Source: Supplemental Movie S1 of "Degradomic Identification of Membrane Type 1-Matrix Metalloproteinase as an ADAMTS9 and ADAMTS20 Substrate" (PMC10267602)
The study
The authors compare parental human RPE-1 cells (a retinal pigment epithelium line that does not express ADAMTS20) with D12, a clonal line derived from them in which ADAMTS9 was inactivated by CRISPR-Cas9. They study cell shape, contact with the substratum and the proteins these proteases cut.

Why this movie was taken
It is the wild-type (parental) half of a pair; Movie S2 shows D12 cells. Cells were seeded on glass-bottom dishes and live imaging began about 30 min later. No fluorescent marker is used. The supplement describes combined interference reflection microscopy (IRM) and differential interference contrast; the file is a single greyscale panel. In IRM, areas close to the glass look dark and areas further away look brighter. 40x oil objective, 488 nm light, one image per minute for 2 h. The printed clock starts at zero when filming starts, not at seeding. Scale bar 25 µm. No genotype is printed in the frames; identification rests on the caption.

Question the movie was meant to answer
How do parental RPE-1 cells make contact with the glass in the first hours after seeding, and what shapes do they take?

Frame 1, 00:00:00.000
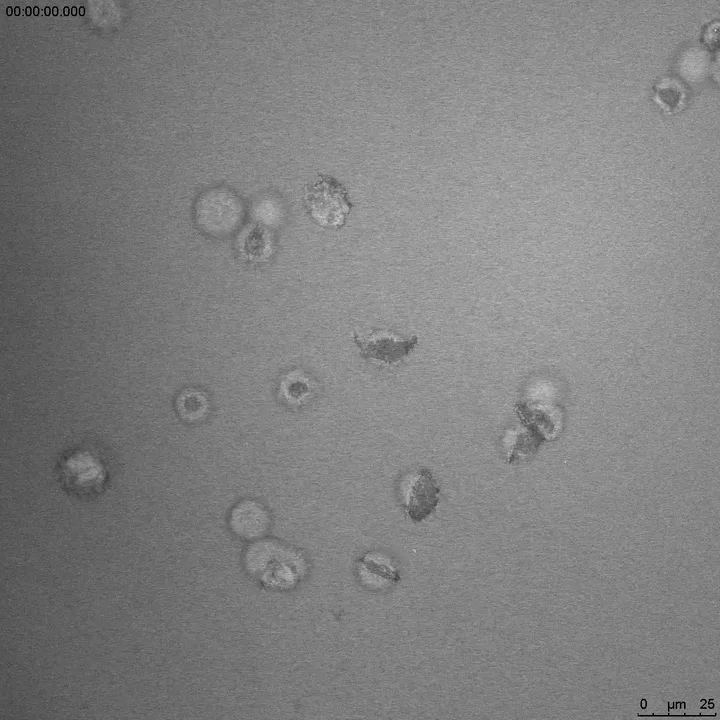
These are parental RPE-1 epithelial cells, which make ADAMTS9, settling onto glass about half an hour after seeding. A suspended cell is held round by its contractile actomyosin cortex. In adherent cells generally, integrins bind matrix proteins adsorbed from serum or secreted by the cell, then recruit talin, vinculin and actin, while Arp2/3-driven actin polymerisation pushes the margin outward and myosin II tensions the new adhesions. ADAMTS9 cuts matrix proteins outside the cell, so it could alter what the integrins hold. This movie sets the normal course against which the knockout is compared; it shows how close the membrane lies to the glass, not the protease or the adhesion proteins.

The population is at mixed stages of attachment. Several cells are still spheres, roughly 12–16 µm across, with no dark contact zone, so they are probably resting or loosely tethered. Others have a small dark central footprint inside a brighter ring, as expected when the underside of a sphere touches first and its flanks still curve away. A few are further on: their broad dark footprints lie off-centre with ragged edges, and one is a crescent with two pointed ends, so contact is already growing unequally around the cell. Some cells touch in small clusters, where neighbours may limit the directions open for spreading.

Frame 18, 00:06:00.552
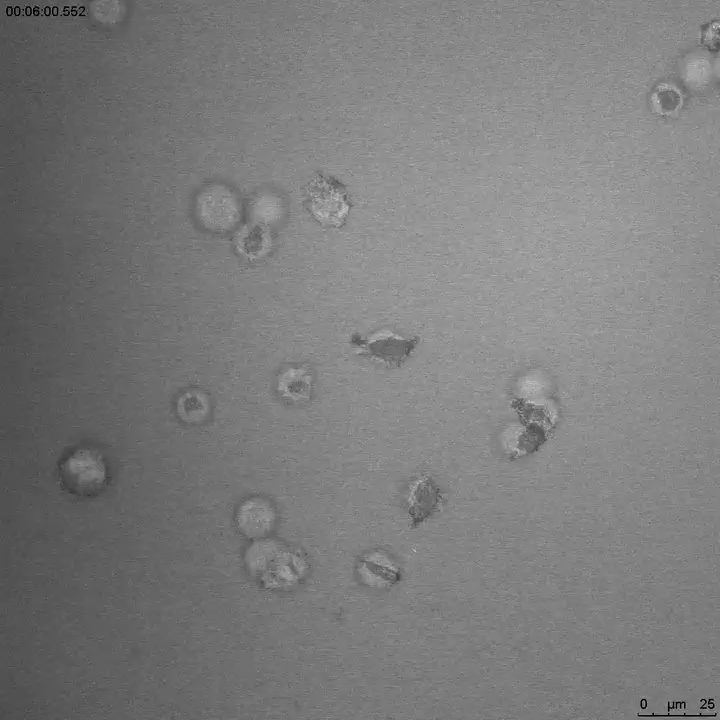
The attached cells are reshaping their contacts rather than simply enlarging them, while the spheres still lack firm grip. In six minutes the crescent-shaped cell gains a small dark patch at one pointed tip, separated from its main footprint by brighter, raised membrane. A protrusion has probably touched down there and begun a new adhesion site ahead of the body. A neighbouring round cell with a central footprint becomes angular, suggesting that its margin is now pulled between a few local anchors. Another partly spread cell tapers toward a spindle as its bright overhang shrinks, and in the cluster one footprint draws into a compact dark patch. Contact is therefore both gained and lost, as expected if actin-driven protrusion competes with myosin contraction.

Two spheres within clusters shift by about 2–3 µm without forming footprints, which supports loose tethering. The cell with a slit-like contact barely changes, so progress remains uneven across the population.

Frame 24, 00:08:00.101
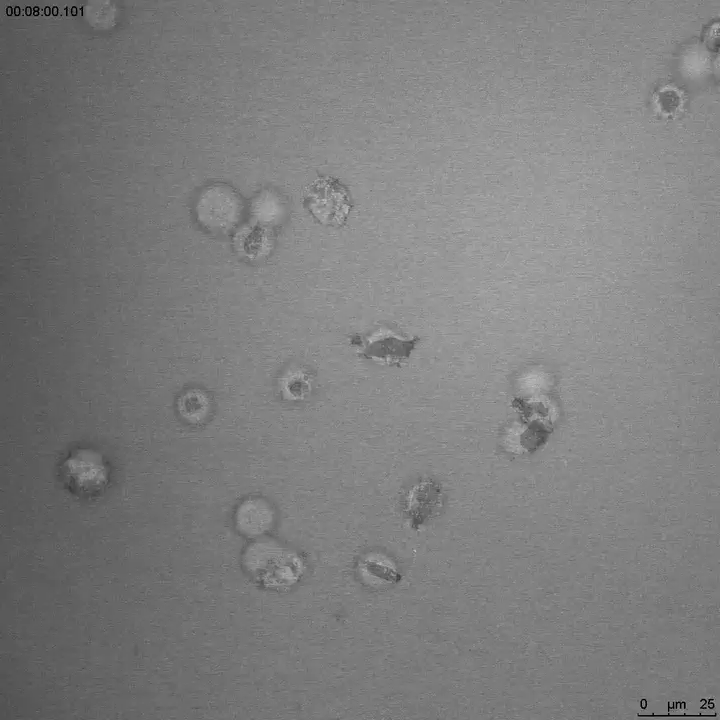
Several attached cells lose or redistribute contact over these two minutes, so early adhesion is still reversible. The spindle-like cell keeps its footprint for the first minute. By the second its underside has become paler and mottled, leaving a narrow dark contact at the tapered tip. Probably the membrane has partly lifted while that tip holds, although a small focus change could contribute to the paling. In the crescent-shaped cell both end contacts persist, while brighter, raised membrane now separates its lower margin from a few small peripheral contacts. Cortical tension acting against weak, discrete anchors could explain this. The lower cell in the right-hand cluster consolidates its footprint into a more even dark patch.

The angular cell loses most of its corners around a persistent central footprint, so its earlier angularity was more transient than stable anchoring would suggest. The large, isolated cell changes its edge each minute without gaining a broad footprint, consistent with blebbing or ruffling. The spheres and slit-contact cell show little progress.

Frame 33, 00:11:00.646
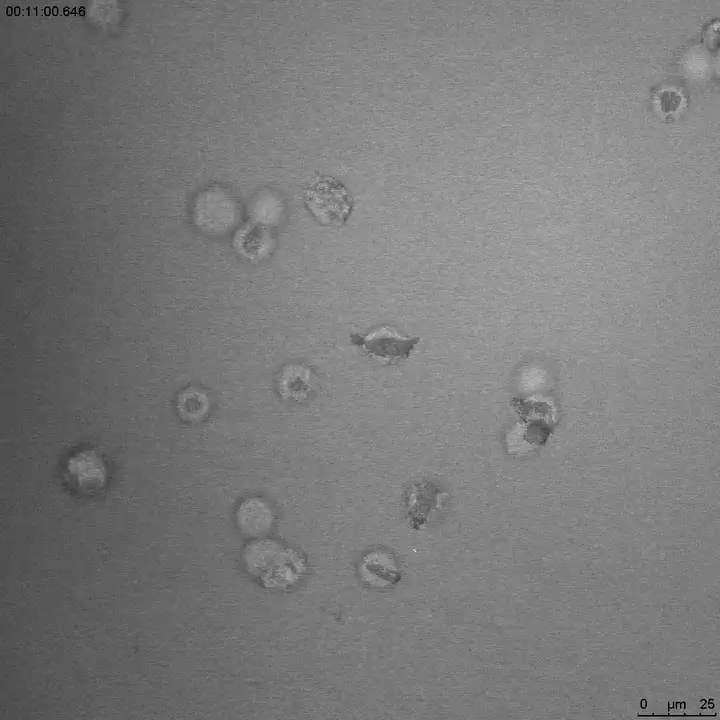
The cells are remodelling contacts around places they already hold, with little net spreading. In the crescent-shaped cell, the contact at one pointed tip now joins the main footprint in a nearly continuous dark band, and the raised strip along its lower margin has narrowed. The membrane has probably settled between existing anchors, which supports the earlier idea that a protrusion can touch down first and the body follow.

The spindle-like cell still holds its tapered tip, while a bright lobe now bulges from its flank. Such a lobe could be a bleb, pushed out by cortical pressure, or an actin-driven ruffle; either way, that membrane is not closely applied to the glass. In the right-hand cluster, the lower cell's footprint becomes smaller and rounder. The formerly angular cell keeps a central contact, but it becomes paler and more broken up beneath an irregular margin, so even the central footprint can weaken. The spheres and the slit-contact cell make little progress.

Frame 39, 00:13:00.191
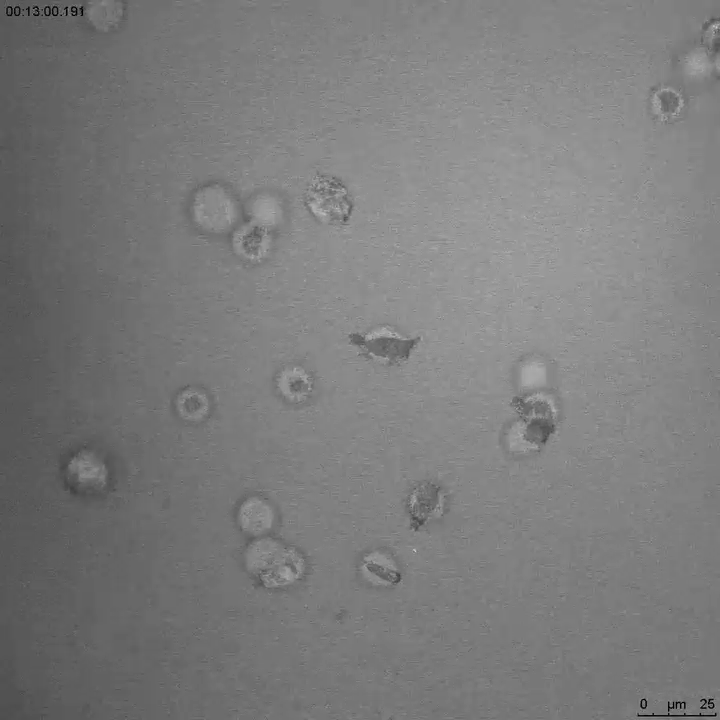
The attached cells hold the contacts they already have without a net gain, and one short-lived protrusion collapses against the flank without leaving a foothold. The spindle-like cell's bright flank lobe shrinks by the first minute, and by the second it has flattened into a narrow raised strip farther along the same flank. Collapse this quick favours a bleb that the actomyosin cortex refilled and pulled in, although a folding ruffle remains possible. The tapered tip stays dark throughout, but the footprint under the body is no larger than at 11 minutes, so its earlier paling has not clearly reversed; the anchored tip probably keeps the cell in place while part of its body stays raised.

The crescent-shaped cell keeps both end contacts and the dark band between them, its far flank still raised. In the right-hand cluster, the lower cell's rounded footprint becomes more angular at its outer edge, suggesting small new protrusions touching down. The formerly angular cell rounds up around a compact central contact, as if cortical tension now outweighs its peripheral grip. The spheres still form no footprint.

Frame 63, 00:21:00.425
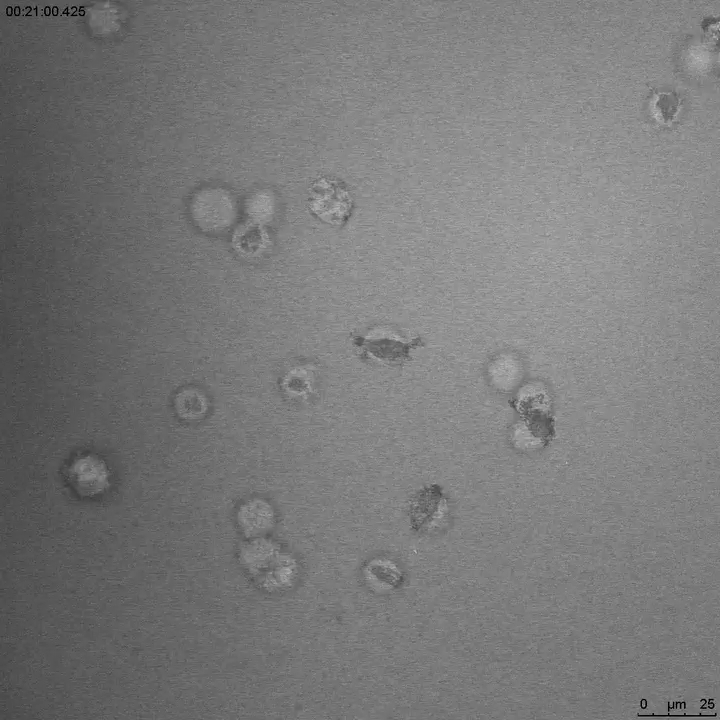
The cells are moving their grip from one part of the underside to another, so early anchors guide shape without fixing it. The spindle-like cell shows this best: its opposite end darkens from about 15 minutes and is strongly dark by 16–17, and its footprint then runs along one flank to that end, while the old tapered tip weakens and the other flank bulges upward. The tip was therefore a less lasting anchor than earlier notes suggested. Probably new adhesions formed at the far end and myosin tension redistributed across the cell.

The crescent-shaped cell keeps both ends, but they thin into small, branched contacts, as if pulled between discrete anchors. The formerly angular cell grows irregular points again around a persistent core, consistent with repeated probing. At the upper right, a round cell's footprint becomes elongated and its outline angular, another departure from symmetry.

In the right-hand cluster, the upper sphere shifts about 9 µm around its neighbour without a footprint, strengthening the case for loose tethering.

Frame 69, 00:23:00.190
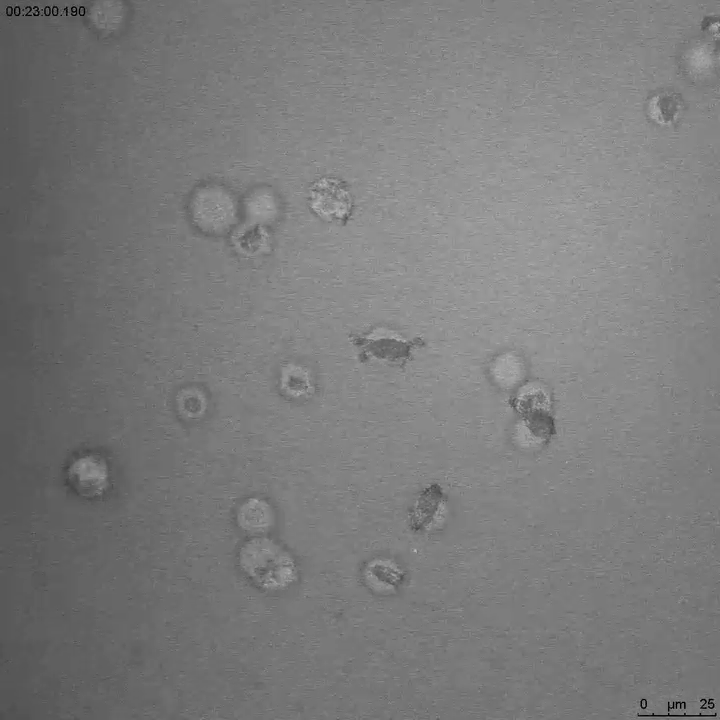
The attached cells mostly hold the contacts they have while outer feet become better defined, with little gain in spread area. The crescent-shaped cell shows this most clearly: its footprint stays near 95–99 µm², while small dark feet persist at both ends and become more distinct along its lower margin, with brighter, raised membrane between. The cell probably probes with short actin-driven protrusions and keeps those whose integrins hold, while myosin tension lifts the membrane between them. The spindle-like cell's underside looks less mottled and a little narrower between its ends, but image compression also smooths these two minutes, so a firmer grip cannot be assumed.

The formerly angular cell again loses most of its points within two minutes but keeps its core, so those probes remain short-lived. The upper-right cell's contact shifts to one side, leaving the opposite flank raised, and the slit-contact cell's footprint becomes more ragged toward one end. Both are becoming less symmetric, though the slit cell's change is small. The spheres still show no dark footprint.

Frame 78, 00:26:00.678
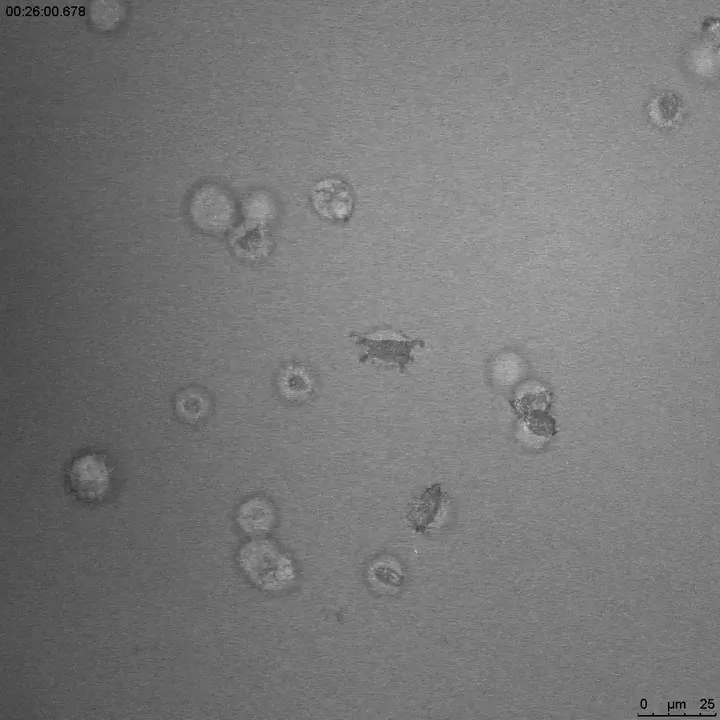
The best-attached cells are filling in the gaps between their outer footholds, while weaker cells probe without keeping what they gain. In the crescent-shaped cell, the main footprint broadens until it reaches both ends and takes in the feet along the lower margin, so the contact is now roughly four-cornered with concave edges. That shape is what a contractile actomyosin network produces when pulled between discrete anchors, and it supports the idea that the body settles behind points that hold. The lower cell of the upper-left cluster also gains ground, its contact becoming larger and more irregular on the side away from its neighbours.

The spindle-like cell keeps its long footprint, but its edge roughens into small points. The formerly angular cell again withdraws its points around a central core, now with a scalloped rim. The slit-contact cell's ragged end rounds off into a compact oval, so its earlier asymmetry was transient. The spheres remain without footprints.

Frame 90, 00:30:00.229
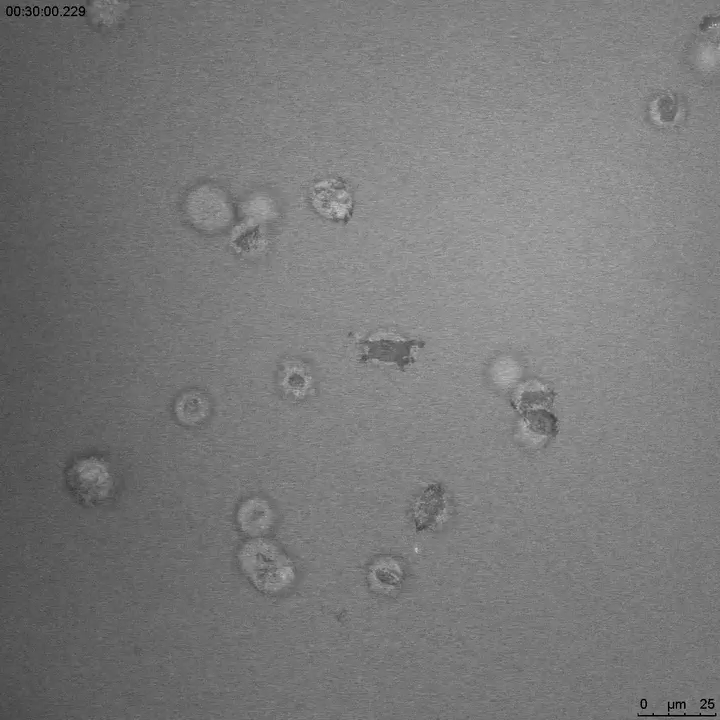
The better-attached cells are trading outlying footholds for contact under the body, and two slower cells may be starting to touch down. The crescent-shaped cell's footprint becomes more rectangular, and one end contact is left as an isolated speck beyond it, while the opposite end stays joined. Probably the membrane linking that foothold to the body lifted or was pulled back by myosin tension, so filling in behind an anchor does not guarantee keeping it. The spindle-like cell broadens from a dark strip into a paler, mottled oval as its raised flank flattens, suggesting looser contact over a wider area. In the right-hand cluster, the middle cell's patchy contact joins into a broad band.

The lower-left pair develops faint central dark mottling, clearer in the larger cell, consistent with early contact though small focus changes could contribute. In the upper-left cluster, the lower cell's footprint draws into a compact wedge, so its recent gain was partly temporary; its two spherical neighbours still lack footprints.

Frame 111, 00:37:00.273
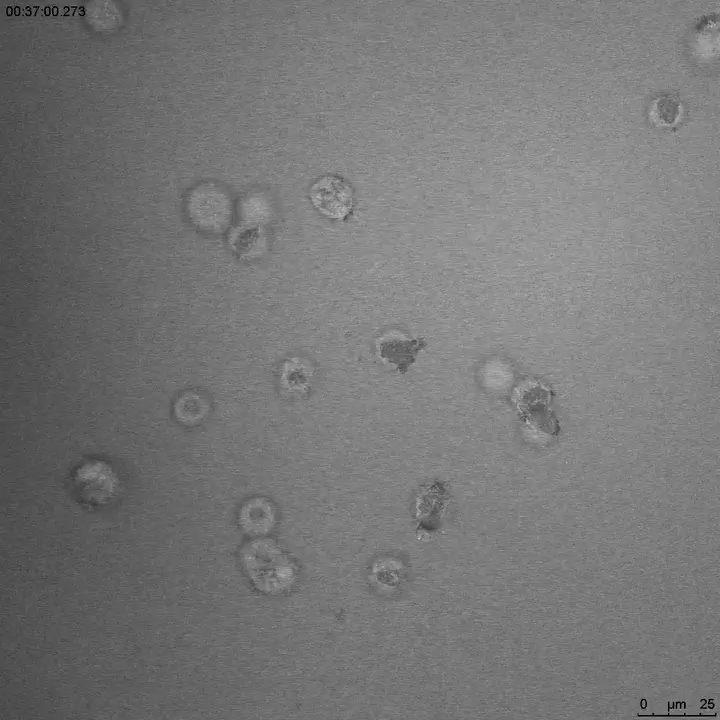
The crescent-shaped cell lets go of one end and gathers over the other, showing that its anchors are not equally strong. The end already reduced to an isolated speck goes at about 32 minutes, and the last foot on that side by 33–34. The footprint then shortens from about 22 to 15 µm into a compact triangle, still held at the opposite end and lower margin, while the freed side rounds up as bright, raised membrane. Myosin tension probably overcame the weaker adhesions, and the body recoiled toward those that held. The cell has therefore lost contact area but become more polarised.

The spindle-like cell narrows again and forms a dark patch at its lower tip, regaining grip where it had weakened. In the right-hand cluster, the lower cell's footprint stretches into a taper pointing away from its neighbours, while the upper sphere shifts about 3 µm, still without a footprint.

In the lower-left pair, the smaller cell's faint central mark firms into a definite contact by 34–36 minutes, so this sphere has touched down. Dark mottling under the larger, uneven body, possibly two overlapping cells, strengthens to 34 minutes and then pales without clearing. The slit-contact cell's footprint also becomes paler and more broken.

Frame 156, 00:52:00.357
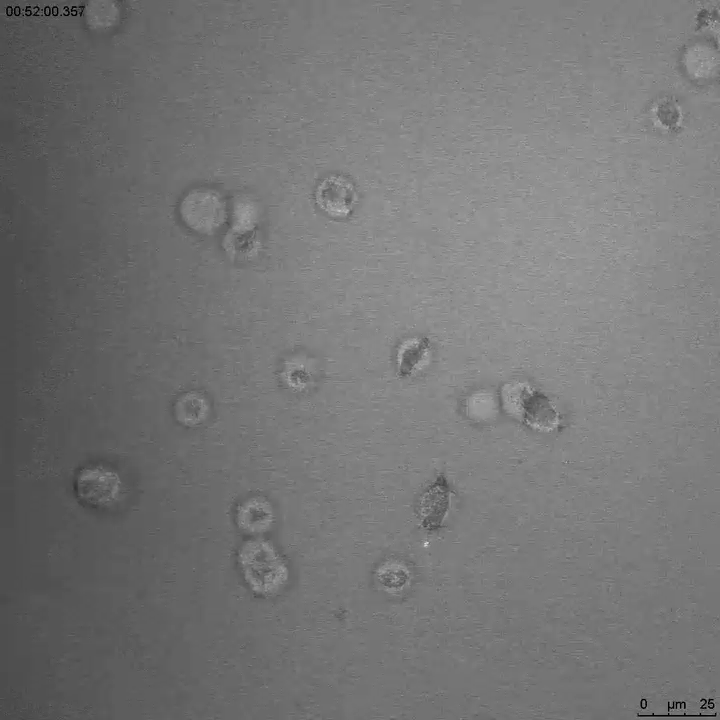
The most advanced cells are polarising along the line between their remaining footholds instead of spreading outward. The crescent-shaped cell's triangular contact narrows progressively from about 39 minutes, leaving by 47 minutes a strip between two end anchors, with raised membrane along both flanks. Actomyosin tension is probably peeling weak lateral contacts while the end adhesions bear load; contact area halves, from about 90 to 45 µm².

The spindle-like cell gains a clearer two-tipped shape, with dark contacts at both ends. The bright speck beyond its lower tip has lain near there since the first frame, so it is not evidence of membrane shed during this retraction.

In the right-hand cluster, the middle cell mostly loses its footprint while a broad oval contact persists beneath the outer cell, although their boundary is unclear. The unattached sphere rolls or swings roughly 10 µm around its neighbour, mainly between 44 and 49 minutes.

In the lower-left pair, the smaller cell keeps its central patch, which becomes less regular. The larger body's contact is strongest at about 38–44 minutes and has weakened by 52, so its grip still fluctuates. The slit-contact cell's footprint goes on fading.

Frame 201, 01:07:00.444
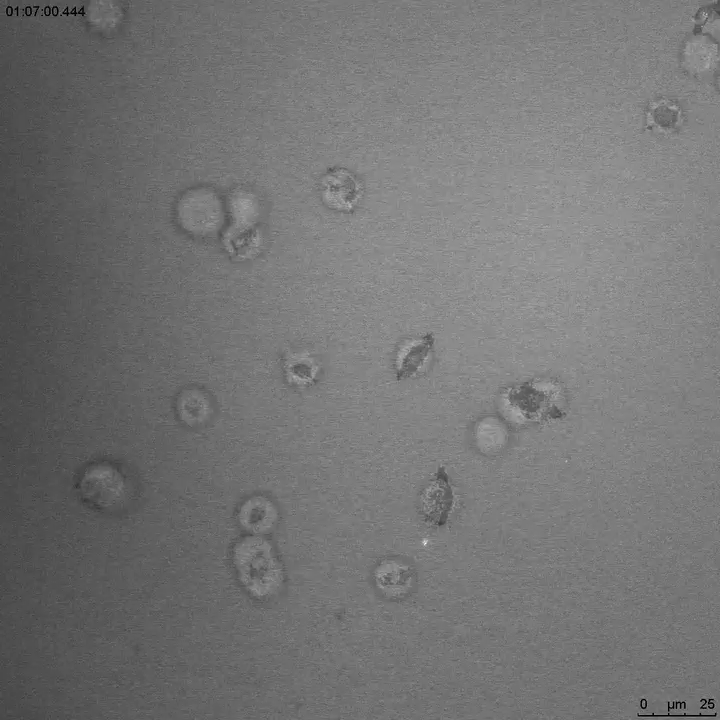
The best-attached cells are extending along the axes set by their end anchors, while slower cells send out small new feet. The crescent-shaped cell, now a spindle, lengthens its contact from about 15 to 19 µm between sharper tips, with both flanks still raised. Protrusions are probably gaining new adhesions at each end, so its earlier narrowing came before elongation, not release. The spindle-like cell reaches further at its upper tip and concentrates its grip along one flank.

The formerly angular cell and the upper-right cell become star-shaped, with points around a persistent core. The angular cell's core roughly doubles after about 64 minutes, so this probing coincides with a gain under the body. Whether the points last is not yet clear.

In the right-hand cluster, the main footprint shifts toward the middle cell by about 59 minutes, later leaving a separate patch under the outer side. Either the contact changed cells or their bodies rearranged. The attached sphere swings about 10 µm, mostly after 62 minutes, still without a footprint.

In the lower-left pair, the smaller cell's central contact enlarges, confirming slow attachment, while the larger body's contact shrinks to its faintest at about 60–64 minutes and only partly recovers.

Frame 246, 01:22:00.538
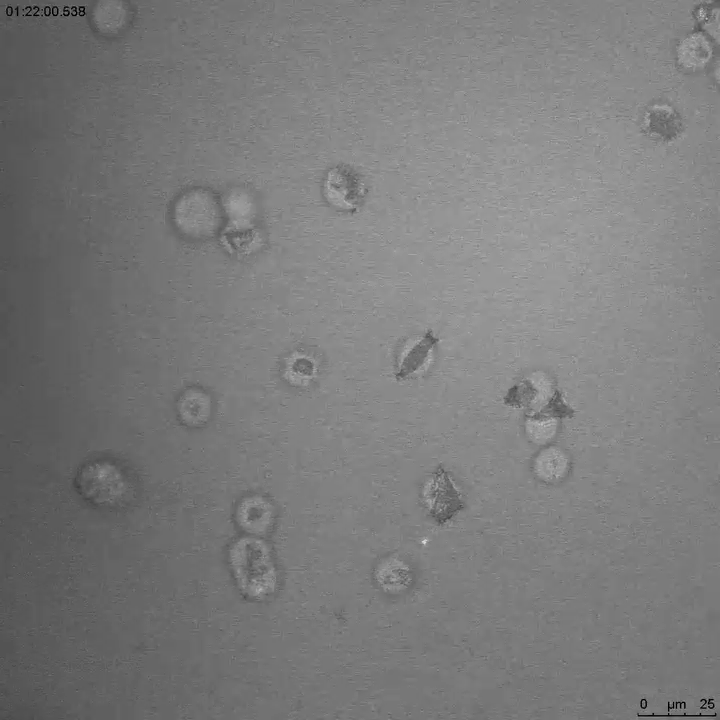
The attached cells now diverge: some fill in contact between footholds, while others still lose theirs. The spindle-like cell widens from a strip into a kite-shaped footprint as one raised flank comes down and gains a corner, so its end-to-end axis was not fixed. Probably a lateral protrusion found a third anchor and the membrane settled behind it. The upper-right cell likewise fills in between its points, and an oval cell beside the upper-left cluster gains a dark, off-centre patch. The former crescent becomes a smoother, slightly longer strip with a flared tip. In contrast, the formerly angular cell again drops its points and rounds up around its core.

In the right-hand cluster, the sphere swings about 13 µm by 01:09, drifts more slowly until about 01:16 and then stays near one spot. The middle body also shifts below its neighbour, and the broad footprint resolves into two pointed feet flanking a raised body. This favours bodies rearranging over contact passing between cells, but which body owns each foot is not yet clear.

A previously featureless sphere near the upper-right edge develops a small central contact, a late touchdown. The upper-left spheres still have none.

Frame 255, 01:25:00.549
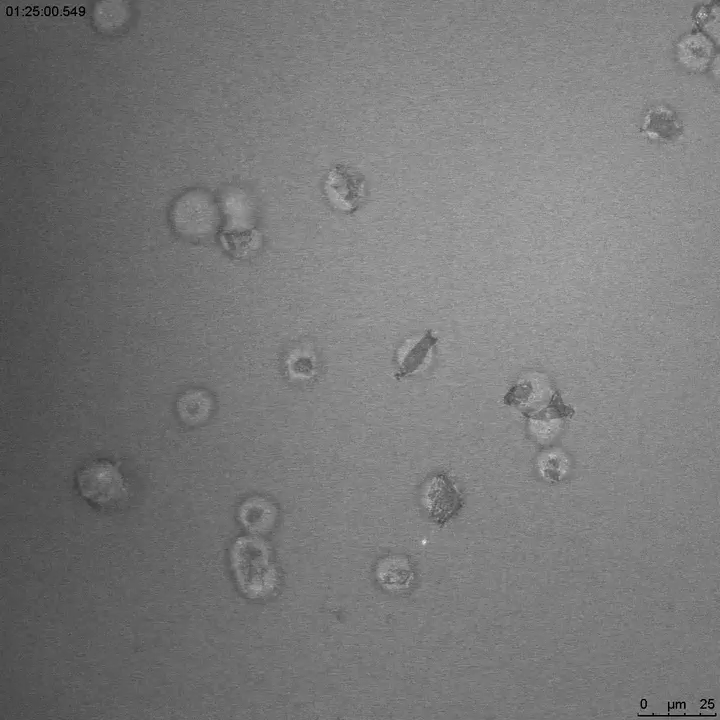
The loosely tethered sphere at the free end of the right-hand cluster now grips the glass. A small central contact appears and darkens over three minutes, then extends toward its outer margin. Its early swinging therefore did not mean it was unable to attach; once its underside stayed near one spot, integrins probably had time to bind and cluster. Next to it, the two pointed feet persist, and a concave dark edge runs more continuously between them where the two upper bodies meet. The edge could be tensed membrane of one cell or the overlapping margins of two crowded cells; the movie does not yet separate these.

Among better-attached cells, the kite-shaped cell withdraws its upper tip by about 2 µm in the last minute, leaving more raised membrane on that flank, probably because myosin tension beats its weakest outer adhesions. The upper-right cell keeps its filled-in footprint at about 60 µm², with short points at its corners. The last frame is crisper, so finer edge changes are uncertain. The former crescent keeps its strip and the formerly angular cell its compact core.

